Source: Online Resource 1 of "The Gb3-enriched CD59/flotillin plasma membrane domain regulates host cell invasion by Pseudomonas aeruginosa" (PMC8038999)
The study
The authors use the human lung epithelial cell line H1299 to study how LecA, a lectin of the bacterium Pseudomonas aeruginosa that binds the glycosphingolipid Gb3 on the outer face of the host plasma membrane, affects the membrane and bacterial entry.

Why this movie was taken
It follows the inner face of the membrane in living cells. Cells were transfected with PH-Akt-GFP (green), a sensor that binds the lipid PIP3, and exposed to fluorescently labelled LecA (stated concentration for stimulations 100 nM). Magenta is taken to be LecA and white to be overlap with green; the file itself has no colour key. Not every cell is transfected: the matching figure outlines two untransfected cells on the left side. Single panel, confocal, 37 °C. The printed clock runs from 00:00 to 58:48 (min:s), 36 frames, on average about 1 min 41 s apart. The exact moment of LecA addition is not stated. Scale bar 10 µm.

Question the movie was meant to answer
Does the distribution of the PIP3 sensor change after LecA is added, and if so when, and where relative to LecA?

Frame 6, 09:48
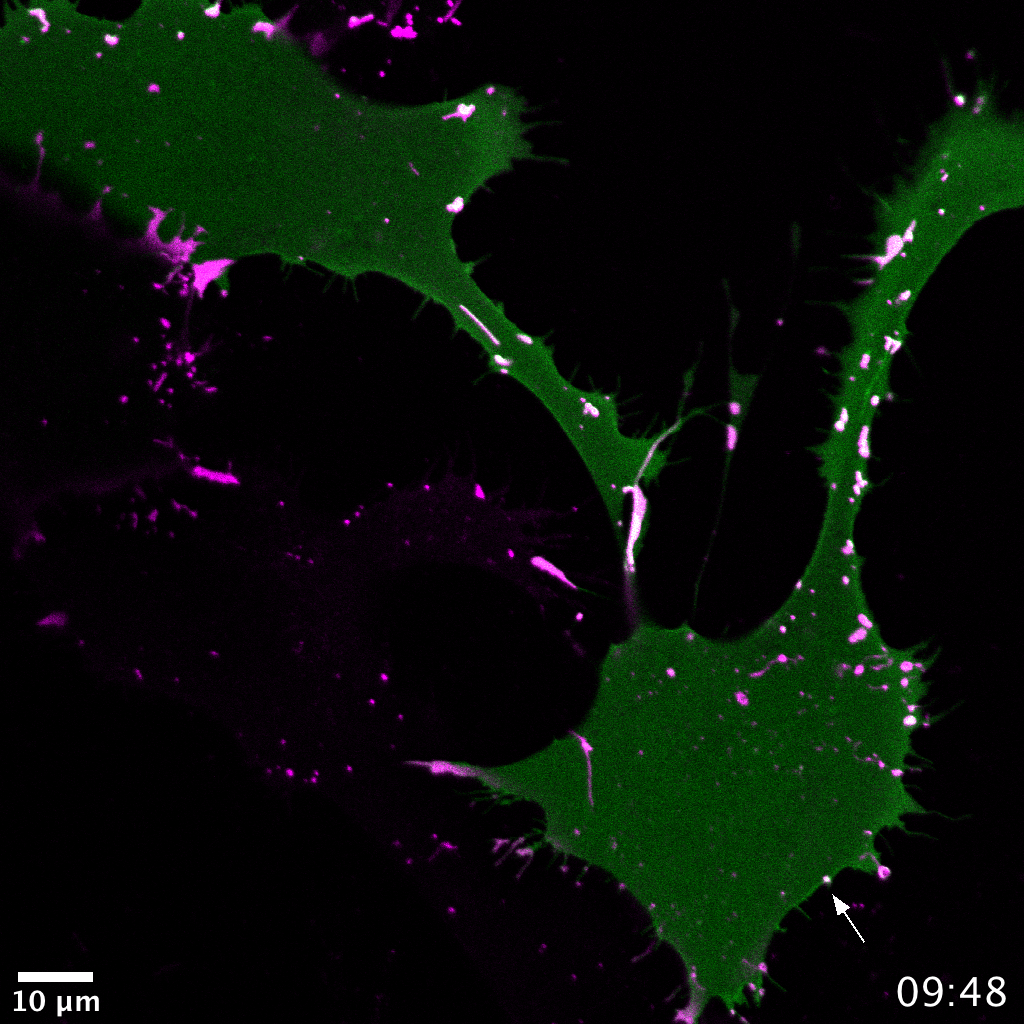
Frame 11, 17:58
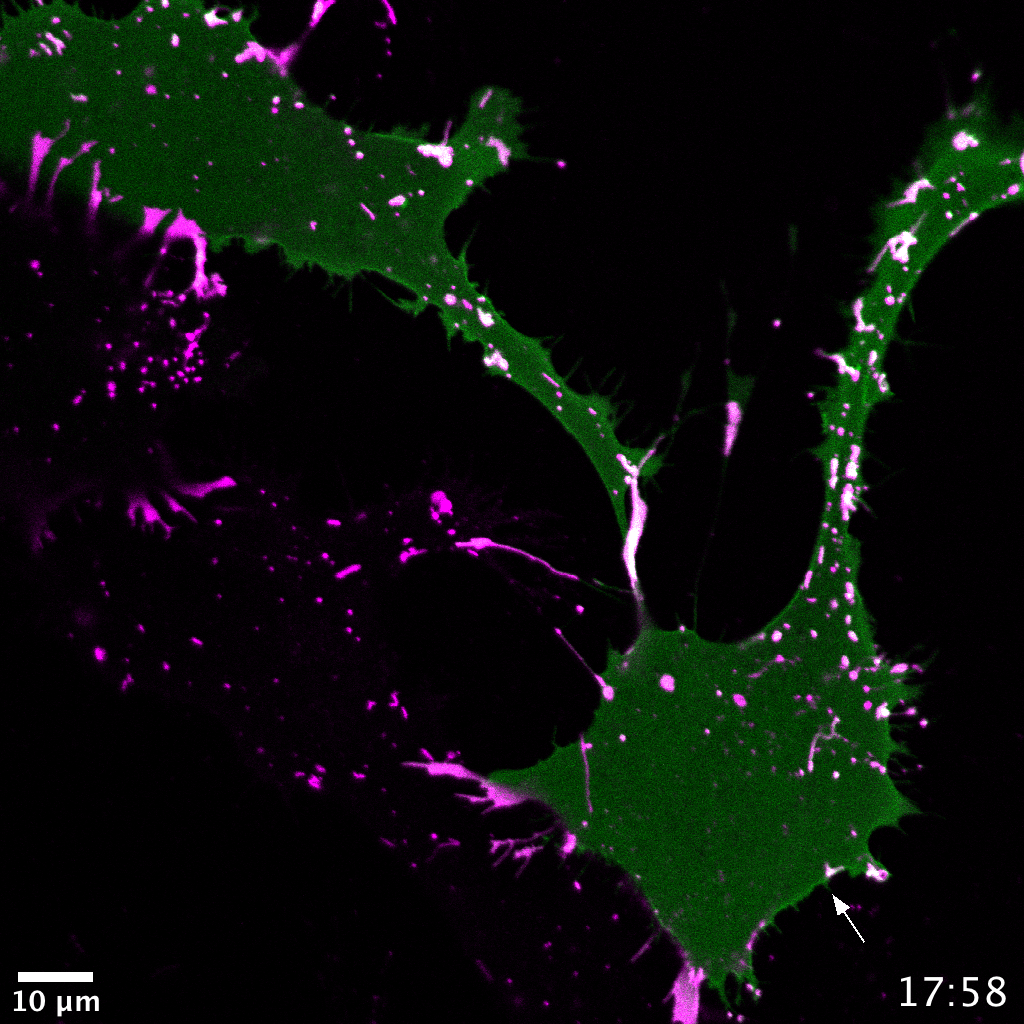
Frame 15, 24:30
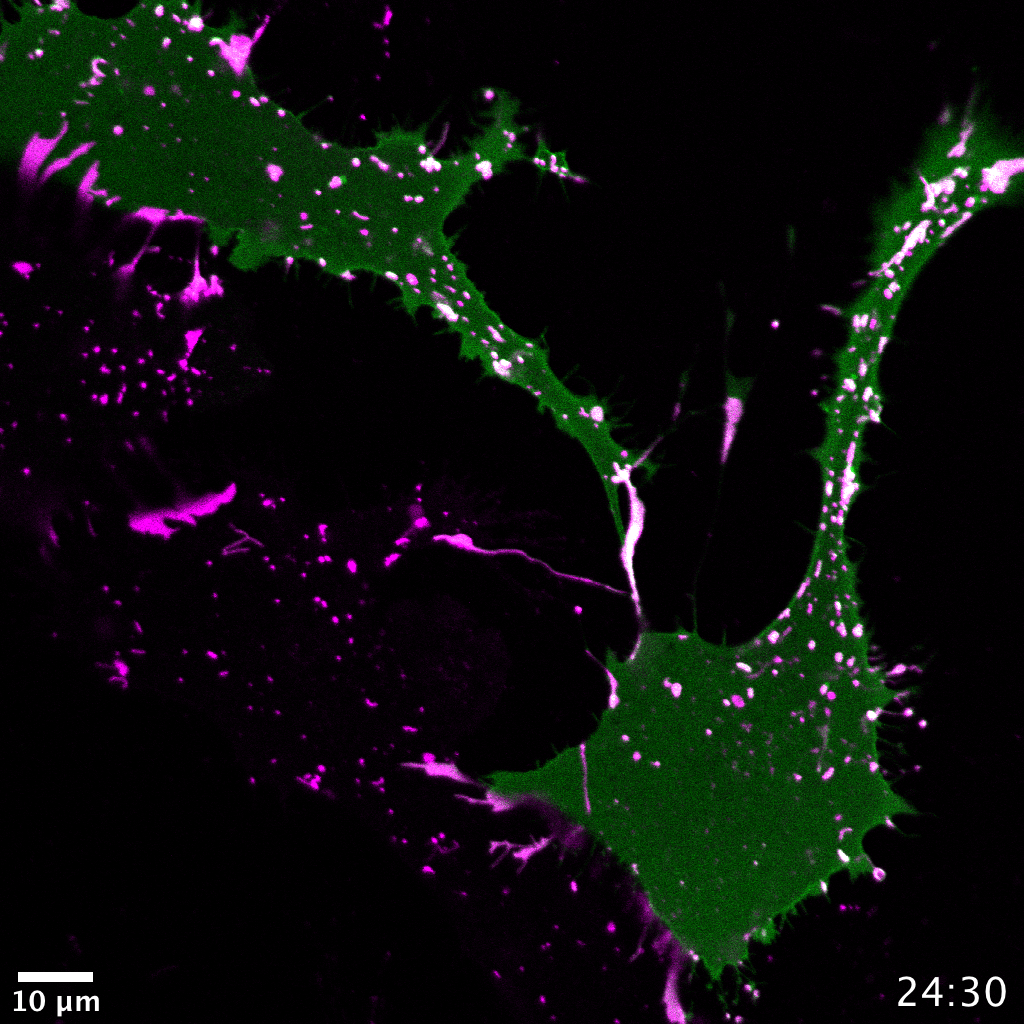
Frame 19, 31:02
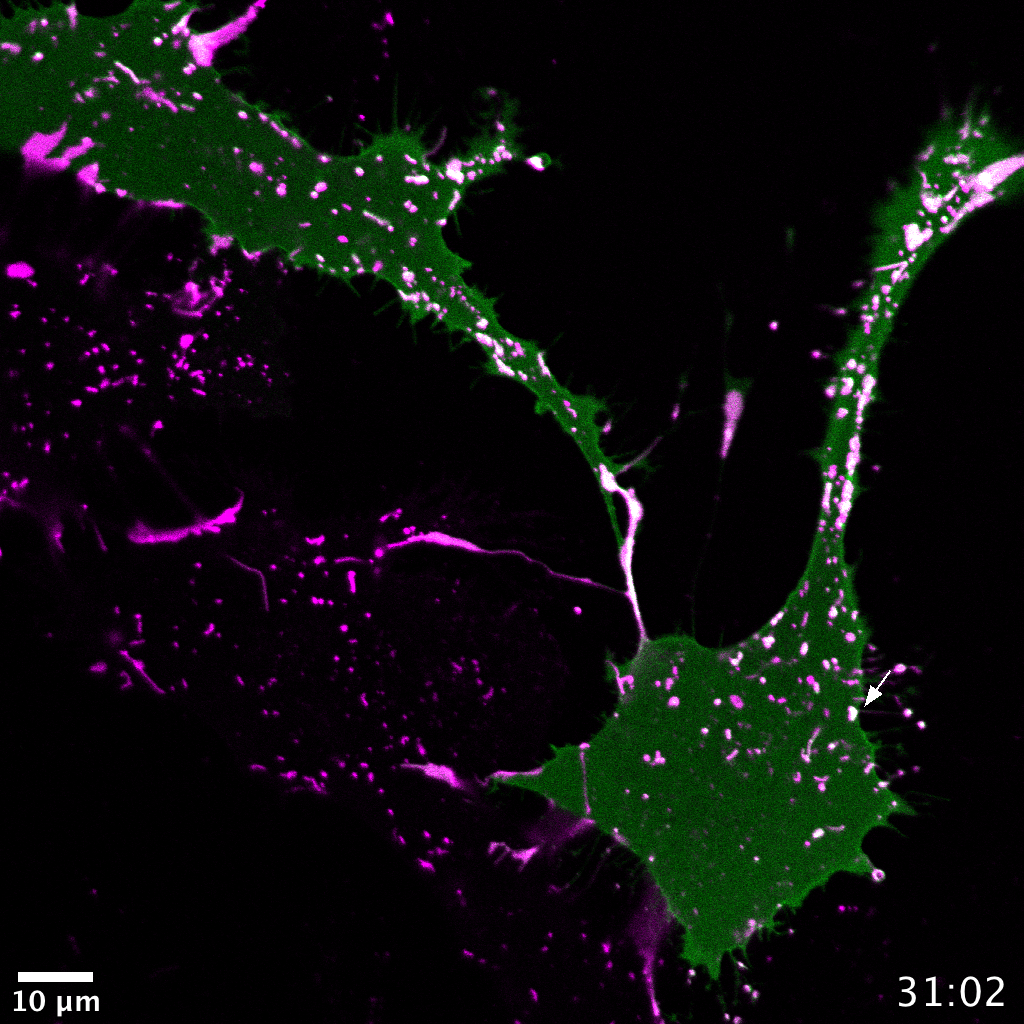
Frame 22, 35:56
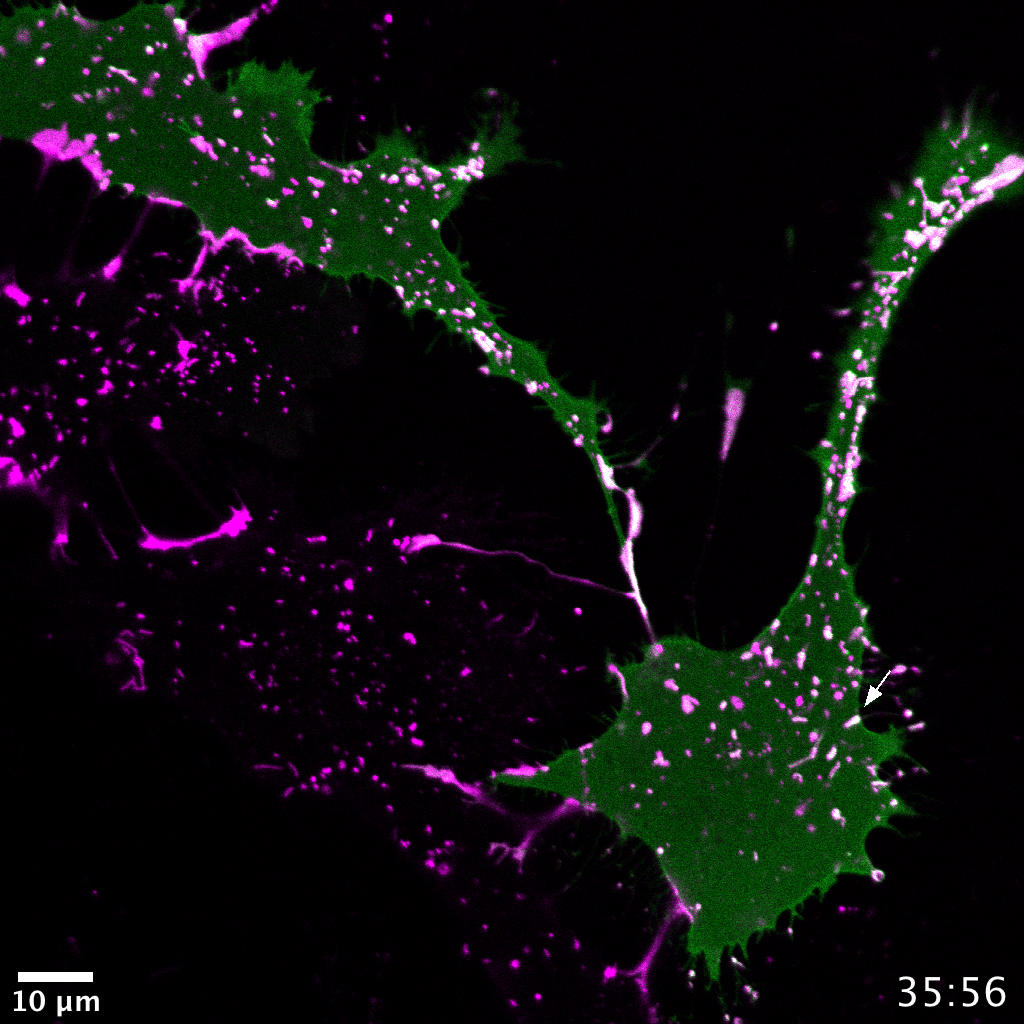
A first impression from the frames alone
A LecA cluster travels inward with a polarised sensor cap that outlasts its departure from the margin. The cluster leaves the margin after 13:04 and moves about 15 µm inward. Its sensor cap lies on one side where LecA is weak, is lost by 31:02 and is faintly back at 32:40. Bleed-through would copy the LecA shape, so the offset is informative. PI3-kinase products normally fall soon after a cup closes, so a cap lasting about 15 minutes that may return is unusual. It could be an unclosed deep fold, a sealed compartment carrying PIP3 or PI(3,4)P2 in a separate domain, or a comet-like patch on its trailing or leading side. The inward movement and offset are seen; uptake and propulsion are inference.

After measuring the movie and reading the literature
Moving lectin cluster drags a one-sided lipid-sensor cap
In one human lung cell, one clump of the bacterial lectin LecA moves about 16 µm inward from the cell edge in 15 minutes, with a compact, lectin-poor patch of a membrane-lipid sensor attached behind it that dims after it stops; whether the clump is inside the cell was not tested.

What is missing comes first. No surface quenching, z-stack, membrane marker, binding-dead sensor or actin marker exists, so uptake, lipid identity and cause are untested. The claim concerns one object in one cell.

LecA binds a glycolipid on the outside of the cell; PH-Akt-GFP reports PI3-kinase lipids (PIP3, also PI(3,4)P2) on the inside. The paper says sensor clusters form at LecA sites and some vanish on uptake. Does this LecA cluster carry a separate sensor patch inward?

It does. The cluster leaves the margin at 13:04 and is 16.5 µm away at 27:46, with two jumps of about 4 µm in 98 s. The first jump, the weakest link, keeps LecA amount and area within 5%, with no rival object of similar size nearby. Neighbours drift far less. In 10 of 10 frames from 14:42 to 29:24 a compact LecA-poor lobe beside it has more than twice background green. LecA in untransfected cells gives almost no green. A fixed channel offset of about 1.4 pixels cannot explain a lobe 7-12 pixels away that changes direction.

The lobe trails in 9 of 9 moving steps and swings sideways when the cluster stops. Passive drag predicts that. It is not a rule: 414 steps of other clusters show equal trailing and leading, with only a weak trend at large offsets (21 versus 11 of 49). The reported loss and return is one dim frame.

The long persistence is not special. Of deep LecA clusters, 204 of 271 are sensor-positive against 0 of 294 control positions, although retention is lower in the intermediate band. Either the lipids persist on internal carriers, or many 'deep' clusters are still on the upper or lower surface of this flat cell; a single plane cannot tell. What is distinctive is the LecA-poor lobe: one lasting example, and ten candidates of one or two frames.

I favour a compartment or deep fold dragging a LecA-poor, sensor-binding membrane domain (50%), over a surface-connected fold (30%) and a docked second vesicle (12%).

Fig. 5 contains this cluster unmarked; Figs 6 and 8 and the supplement legends do not describe the offset, and the S8 image could not be opened. The nearest opened study, LecB beads with the same sensor, reports transient PIP3 before uptake. What is left as new is a single carried, trailing, lectin-poor cap.

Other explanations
1. Still open to the surface: a cluster and fold sliding on the ventral or dorsal membrane with PI3-kinase active (30%). For: single plane through a flat cell; deep clusters stay sensor-positive all hour. Against: 4-µm jumps are fast compared with neighbours.
2. A separate PIP3-positive, LecA-negative vesicle docked on the LecA carrier (12%). For: round lobe of about 1.2-1.6 µm. Against a large fluid-filled vesicle: no clear dark lumen. Chance passage does not fit ten frames of co-movement.
3. Actin-driven propulsion with the sensor on the trailing side (4%). For: 9 of 9 trailing steps here. Against: no actin marker, slow average speed, no overall trailing bias in other clusters, and one other capped object with the cap leading in frame 35, on an insecure track.
4. Soluble GFP in a thick pocket rather than lipid binding (3%). No plain-GFP or membrane control.
5. Bleed-through, channel shift or drift as the cause of the cap (<1%): checks. The cap is also clear in stalled frame 18.

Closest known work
Nearest opened: PMC9239240 (LecB; passages). Same sensor and same bacterium; live MDCK cells show a transient PIP3 burst before uptake of LecB-coated beads. Differs: no LecA-poor cap carried with the lectin.
PMC8038999 (source, opened in passages): same movie, PIP3 clusters at LecA, some lost on uptake.
PMC4179697 (macropinosome review, opened in passages): PIP3 rises in the cup and is converted to PI(3,4)P2 on internalisation, so PH-Akt could stay on an internal compartment; no one-sided trailing patch in the passages read.
PMC8325962 (JIP4/Phafin2 tubulating subdomains on macropinosomes; abstract only): subdomains on an endocytic vesicle, with a different lipid (PtdIns3P).
PMC7614961 (Dictyostelium cups with PIP3 domains; abstract only).
Left as new: one LecA-poor, sensor-rich cap carried on the trailing side of a LecA cluster for 15 min. Ten searches found no report of that.

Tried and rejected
Bleed-through in untransfected cells: negligible above black level. Channel shift: real at about 1.4 px, too small and too constant. Drift: none after the jump between frames 1 and 2. True loss and return at 31:02/32:40: frame 19 still has z 4.7. 'Unusual persistence': not supported (204 of 271 deep clusters positive, control 0 of 294). In the intermediate band 20-40 px from the margin the fraction is lower and falls to 0.50 in frame 36, so some do lose sensor. Trailing as a rule: not supported (114 or so of 414 trailing, equally many leading; the 21 versus 11 of 49 at large offsets is weak and post hoc). Two other capped objects had mixed angles on insecure tracks. In a centroid version of the test this cluster has cosine -0.61 to -1.00 in frames 10-18, but +0.98 in frame 19 and +0.33 in frame 20, when it is stalled and the offset or step is tiny. The automatic cap values in frames 5-8 reflect the cell edge or fixed offset and were not used.

